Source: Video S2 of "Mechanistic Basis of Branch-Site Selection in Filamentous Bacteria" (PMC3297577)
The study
The authors combine live time-lapse imaging, measurements from still images and mathematical modelling to ask how the filamentous bacterium Streptomyces coelicolor chooses where new hyphal branches form. They follow DivIVA, a protein essential for tip growth, already known to sit in foci at hyphal tips and at sites of future branches.

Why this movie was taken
It is one example from the live imaging of hyphae growing on agarose pads (Oxoid antibiotic medium no. 3). The cells express DivIVA-EGFP (green), used as a marker for the protein complex that organises tip growth; no other treatment is stated for this movie. The hypha appears dark on a grey background, probably a transmitted-light image, though the paper does not specify this. Single panel. Images were taken every 6 min, for about 42 min; the printed clock reads hours:minutes:seconds. Scale bar 3 µm.

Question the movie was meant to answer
How do the position, number and size of DivIVA foci change over time, and how do they relate to where and when the hypha grows?

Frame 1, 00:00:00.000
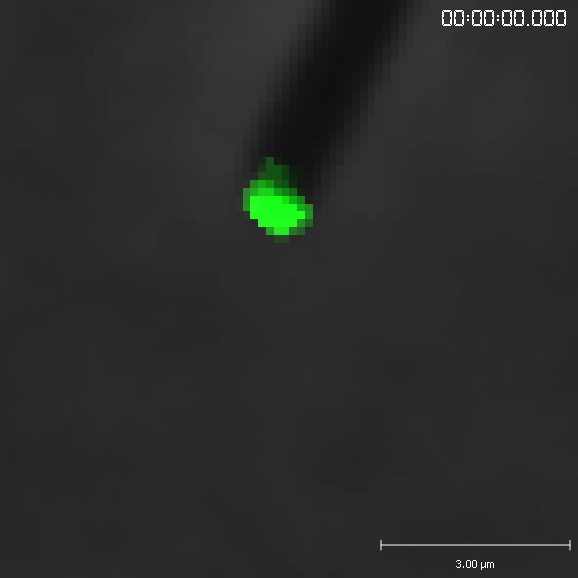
A single hypha of *Streptomyces coelicolor* ends here in its growing pole. In this bacterium new wall goes in at the tip, and the older wall behind is largely rigid and does not elongate. From other work, DivIVA is a coiled-coil protein that self-assembles into large membrane-bound clusters, favours strongly curved membrane, and forms the core of a tip-organising complex, the polarisome, that directs peptidoglycan synthesis to the apex. Turgor probably stretches the freshly made, softer wall forward. Small DivIVA foci also appear along lateral walls and mark future branches, so each hypha must somehow create new growth zones away from its existing tip. The movie tests how foci change in number, size and place, and how that relates to growth.

At the start, the hypha has one growth pole: DivIVA-EGFP forms a single strong focus capping the apex, spanning roughly the width of the cell, with no separate focus along the visible flank. The fainter DivIVA signal just behind the cap could be a less dense part of the cluster or simply blur, and the focus looks saturated, so its brightness cannot be read as protein amount. The tip looks set to extend, though one frame cannot show that it is growing.

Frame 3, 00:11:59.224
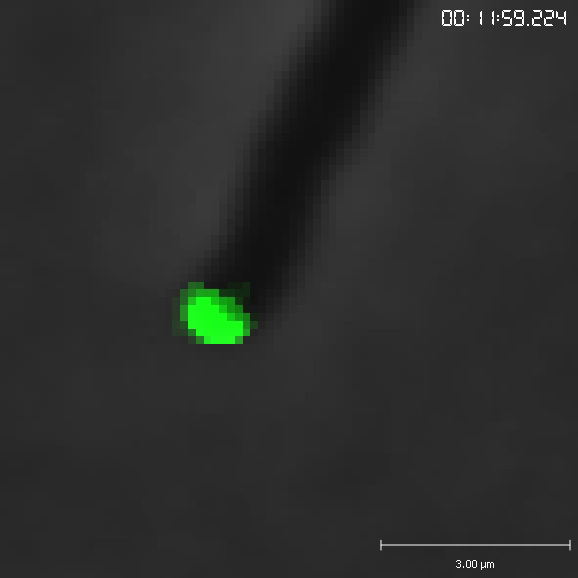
The hypha is elongating from its apex, which confirms the growing tip suspected earlier. The DivIVA cap has advanced about 2 µm in 12 minutes, near 10 µm per hour, and a continuous tube of similar width now fills the path behind it. The older hypha stays essentially in place, so the cell has added new wall at the front rather than slid forward. The tip is also starting to turn: its direction of advance swings by roughly 20 degrees between the first and second 6 minutes.

The DivIVA cluster remains single, compact and about as wide as before. To stay apical while wall is laid down beneath it, the cluster probably has to keep releasing and rebinding subunits, or move as a unit over the membrane, while newly made DivIVA joins it. The fainter signal that trailed the cap has mostly gone, and no separate focus is visible on the new flank, so there is no evidence yet that the cluster has split to seed a branch. The cap sits about 0.1 µm to the side toward which the tip is turning, so it could be steering growth that way, although an offset between image channels could look the same.

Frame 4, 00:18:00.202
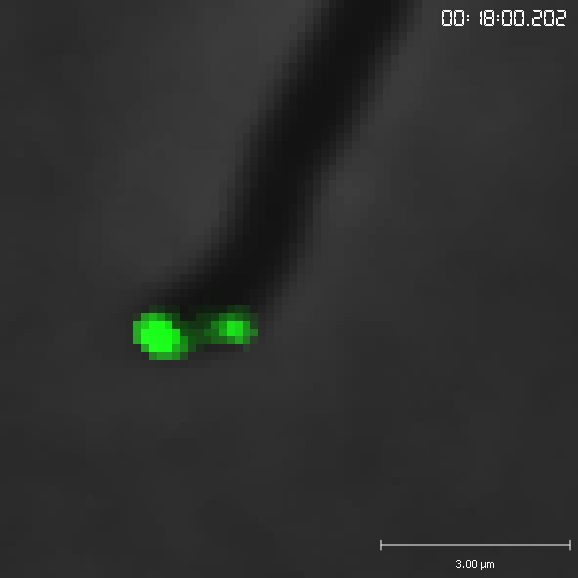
The tip's DivIVA cluster has apparently split, leaving a small daughter focus behind as the apex grows on. The larger focus has moved about 0.9 µm in 6 minutes, so growth continues at roughly its earlier pace. The smaller one lies about 1.2 µm behind it, where the edge of the cap sat before, with faint DivIVA signal between them. That position, an apical focus now smaller than the old cap, and a combined signal close to that of the single cap favour splitting over assembly of a new cluster from free DivIVA, although 6-minute sampling misses the separation itself and saturation makes the comparison rough.

The tip has turned by roughly another 20 degrees toward the side where the cap was displaced. The turn therefore began while the cap was still visibly single, so splitting is not needed to start it; the displaced cap may be steering wall growth, but the small offset does not prove that. The daughter focus sits on the outer side of the bend, where the lingering curve of the old apex may have helped retain DivIVA, since this protein family tends to bind strongly inward-curved membrane (PMC8872289). It could seed a branch if it recruits more DivIVA, but no outgrowth is visible there yet.

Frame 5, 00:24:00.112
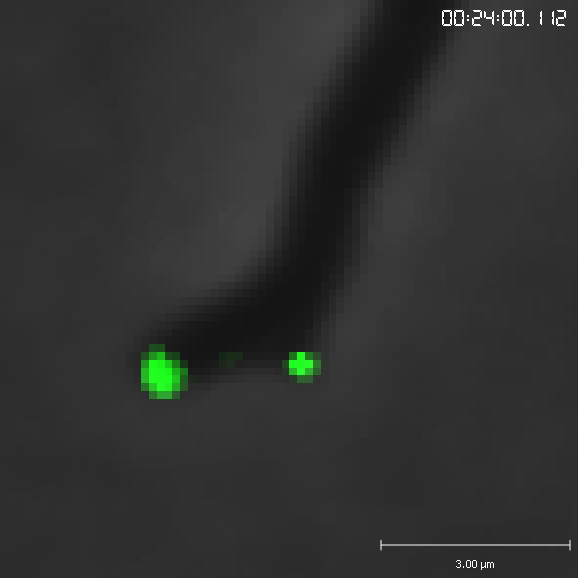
The tip keeps growing, the two DivIVA clusters are now essentially separate, and a branch is probably just starting at the daughter. Allowing for a shift of the whole hypha, the main focus has advanced about 0.9 µm in 6 minutes, so losing DivIVA to the daughter has not visibly slowed the apex. The spacing between foci has grown from about 1.2 to 2.2 µm, partly because the daughter has moved as well.

The daughter no longer lies inside the rounded flank. It has moved outward by roughly 0.5 µm, and the outer bend now juts into a small corner with the focus at its point, making the cell about 0.25 µm thicker there than before. The flank is therefore probably beginning to add wall under the daughter, although the bulge is only a few pixels and should be held lightly.

The daughter has tightened around a slightly brighter core, while the bridge has faded to a trace midway. Its total displayed signal has not risen, so it has more likely condensed than collected the bridge; a change in focus could also sharpen it. A cluster this small, and still smaller than the main one, may thus already suffice to start wall synthesis.

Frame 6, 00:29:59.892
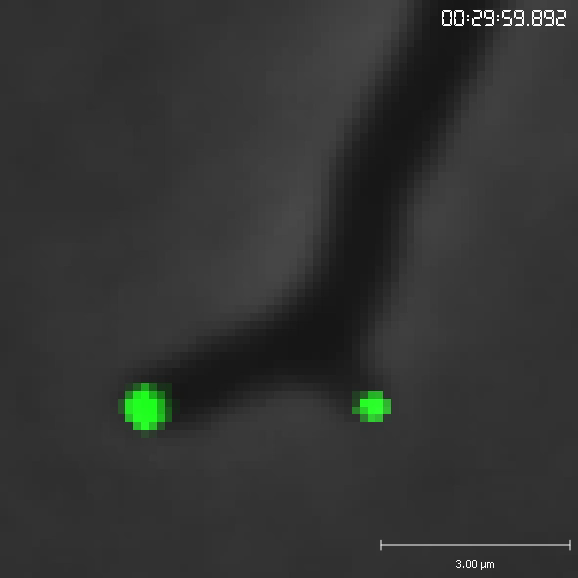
The daughter DivIVA cluster has now clearly founded a branch, so the hypha has two growth poles. At the outer bend, the small corner has pushed out into a short, narrow process tapering toward the focus at its end. Allowing for another shift of the whole hypha, the daughter has moved outward roughly 0.6 µm in 6 minutes, similar to or slightly more than in the previous interval, so it is leading new growth. The cluster has probably recruited the wall-synthesis machinery, letting turgor push out the locally remodelled wall.

The main tip has advanced about 0.9 to 1 µm, so the branch has not visibly slowed it. The daughter's bright core is somewhat broader than before, consistent with gathering DivIVA, and the trace between foci has vanished. An unmistakable process within about 12 minutes of the first visible split, with the first bulge about 6 minutes after it, suggests that a still-small cluster suffices, or that the young, curved wall here yields easily.

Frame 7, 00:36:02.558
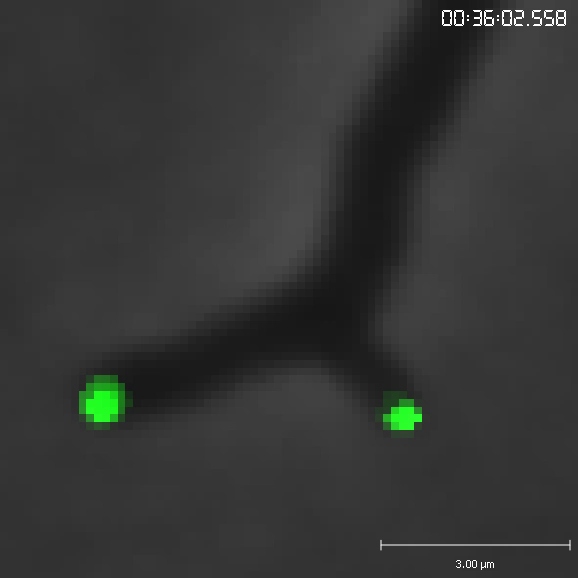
The hypha now extends two poles at once, and the young branch has become a short tube rather than a tapering bulge. Allowing for a shift of the whole hypha, the branch's DivIVA cluster has moved outward roughly 0.6 µm in 6 minutes and the main tip's about 0.9 µm. Both poles therefore hold their earlier pace.

The branch remains narrower than its parent and carries a smaller DivIVA focus. A smaller cluster probably organises wall synthesis over a smaller area, though a new tip may still be widening. The branch focus has a larger bright core than before, the second rise in a row, while the main focus is unchanged, so the new pole is probably still gathering DivIVA. No signal joins them or marks the flanks, so each cluster seems to sustain its own growth zone, probably topped up from shared cytoplasmic DivIVA.

The main tip keeps a nearly straight course. Its focus was displaced by almost 0.2 µm at 24 minutes, yet the tip has not turned toward that side since, which weakens the steering interpretation. The main focus is now nearly centred and the branch focus about 0.1 µm off its axis, so misalignment between image channels is still possible.

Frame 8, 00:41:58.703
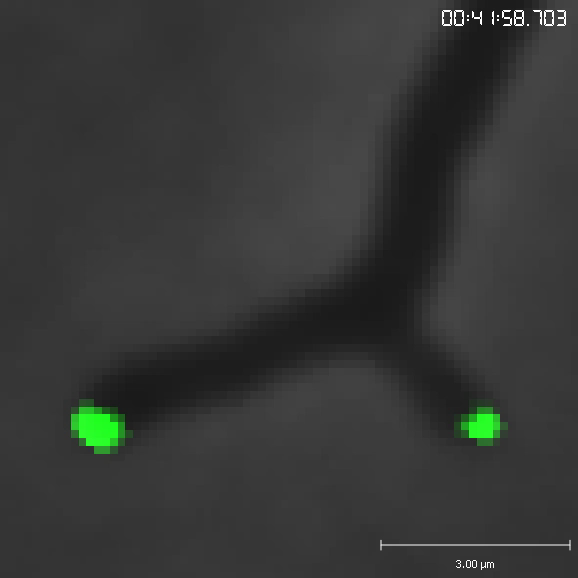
Both growth poles keep extending, so the daughter DivIVA cluster has founded a branch that lasts to the end of the movie. Allowing for another shift of the whole hypha, the main focus has advanced about 1 µm in 6 minutes and the branch focus roughly 0.6 µm. The main tip has therefore held its pace since the split, and the branch shows no clear speeding up.

The main cluster has regained area and now spans more of the apex as a crosswise cap. The branch focus is still about half its size in displayed signal, but it has climbed at every frame since 24 minutes, by about two-thirds in all. Both tips have probably added more DivIVA than growth or exchange removed, although focus and saturation limit that reading. If cluster size sets splitting, regrowth could prepare another daughter, but no new focus is visible.

The main tip now curves toward the side where its focus sits, which partly revives the steering idea. The branch focus has crossed to the other side of its tube's axis, by about 0.1 µm, so one fixed misalignment between channels cannot explain both branch positions, though offsets this small are close to one source pixel. The branch has also widened to nearly the width of its parent, so the new tip has been maturing as it grew.

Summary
The *Streptomyces* hypha grows by adding wall at its apex, where a DivIVA cluster is known to organise synthesis; older wall stays largely rigid. Here one DivIVA cap led the tip about 2 µm forward in the first 12 minutes, near 10 µm per hour, and the tip began to turn between 6 and 12 minutes. Between 12 and 18 minutes the turn continued and the cap apparently split: a large focus stayed with the apex, while a small focus remained at the outer side of the bend, joined by faint signal. By 24 minutes the bridge was almost gone, the foci were about 2.2 µm apart, and the flank had probably begun to bulge under the daughter, which had moved outward by roughly 0.5 µm. By 30 minutes the bulge was a clear tapering process, and by 36 minutes a short tube. Both poles were still extending at 42 minutes, the main tip at roughly 9 µm per hour throughout and the branch near 6. The cell thus made a second growth zone, apparently from part of the first.

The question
The movie answers partly. Position and number are clear: one apical focus (0 to 12 minutes) becomes two (18 minutes). The apical focus stays at the growing tip, the daughter is left behind (18 minutes), and growth then starts exactly at the daughter (probably by 24 minutes, certainly by 30). A first bulge therefore lagged splitting by no more than about 12 minutes. The companion Video S1 shows a slower version: a faint daughter left at the outer side of a bend became several times brighter before its flank grew out, some 18 to 24 minutes after it was first clearly separate. Here the daughter was bright when first seen, which may be why it waited less. Size is less certain. The main focus shrank at splitting and looked larger by 42 minutes; the daughter first tightened, then its displayed signal rose at every frame from 24 to 42 minutes, by about two-thirds in all, while it was already driving growth. Saturation, coarse pixels and focus prevent measuring protein amount or a size threshold, and the single cap's own displayed signal varied by about a quarter between frames. Two hyphae also cannot show how general this is.

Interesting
1. The tip started to turn before its DivIVA cap visibly split, and the daughter stayed on the outer side of the bend, as it also did in Video S1. An off-centre cluster might steer growth and shed its trailing edge, or bending might leave DivIVA on the curved outer wall. Steering has mixed support: the cap lay toward the turn at first, but at 24 minutes the focus was displaced almost 0.2 µm and the tip did not follow. Offsets this small are only one or two source pixels. Faster imaging with registration beads, plus hyphae bent in microchannels, could separate these.

2. The branch is slower and has a smaller focus than the main tip, but its width had nearly reached that of the main hypha by 42 minutes. Cluster size may set the area and rate of wall synthesis, or a young tip may simply be immature; the widening fits the second. Confidence is low to moderate. Unsaturated DivIVA imaging with fluorescent D-amino acid labelling, followed over longer times, could test this.

3. The main tip did not visibly slow after losing DivIVA, suggesting that cluster size does not limit its speed over this range. Its drift-corrected advance stayed between about 0.87 and 0.97 µm per 6 minutes before and after the split. Confidence is low to moderate, given one hypha and 6-minute sampling. Titrating DivIVA expression, or partly ablating foci with a laser, while measuring tip speed would test it.

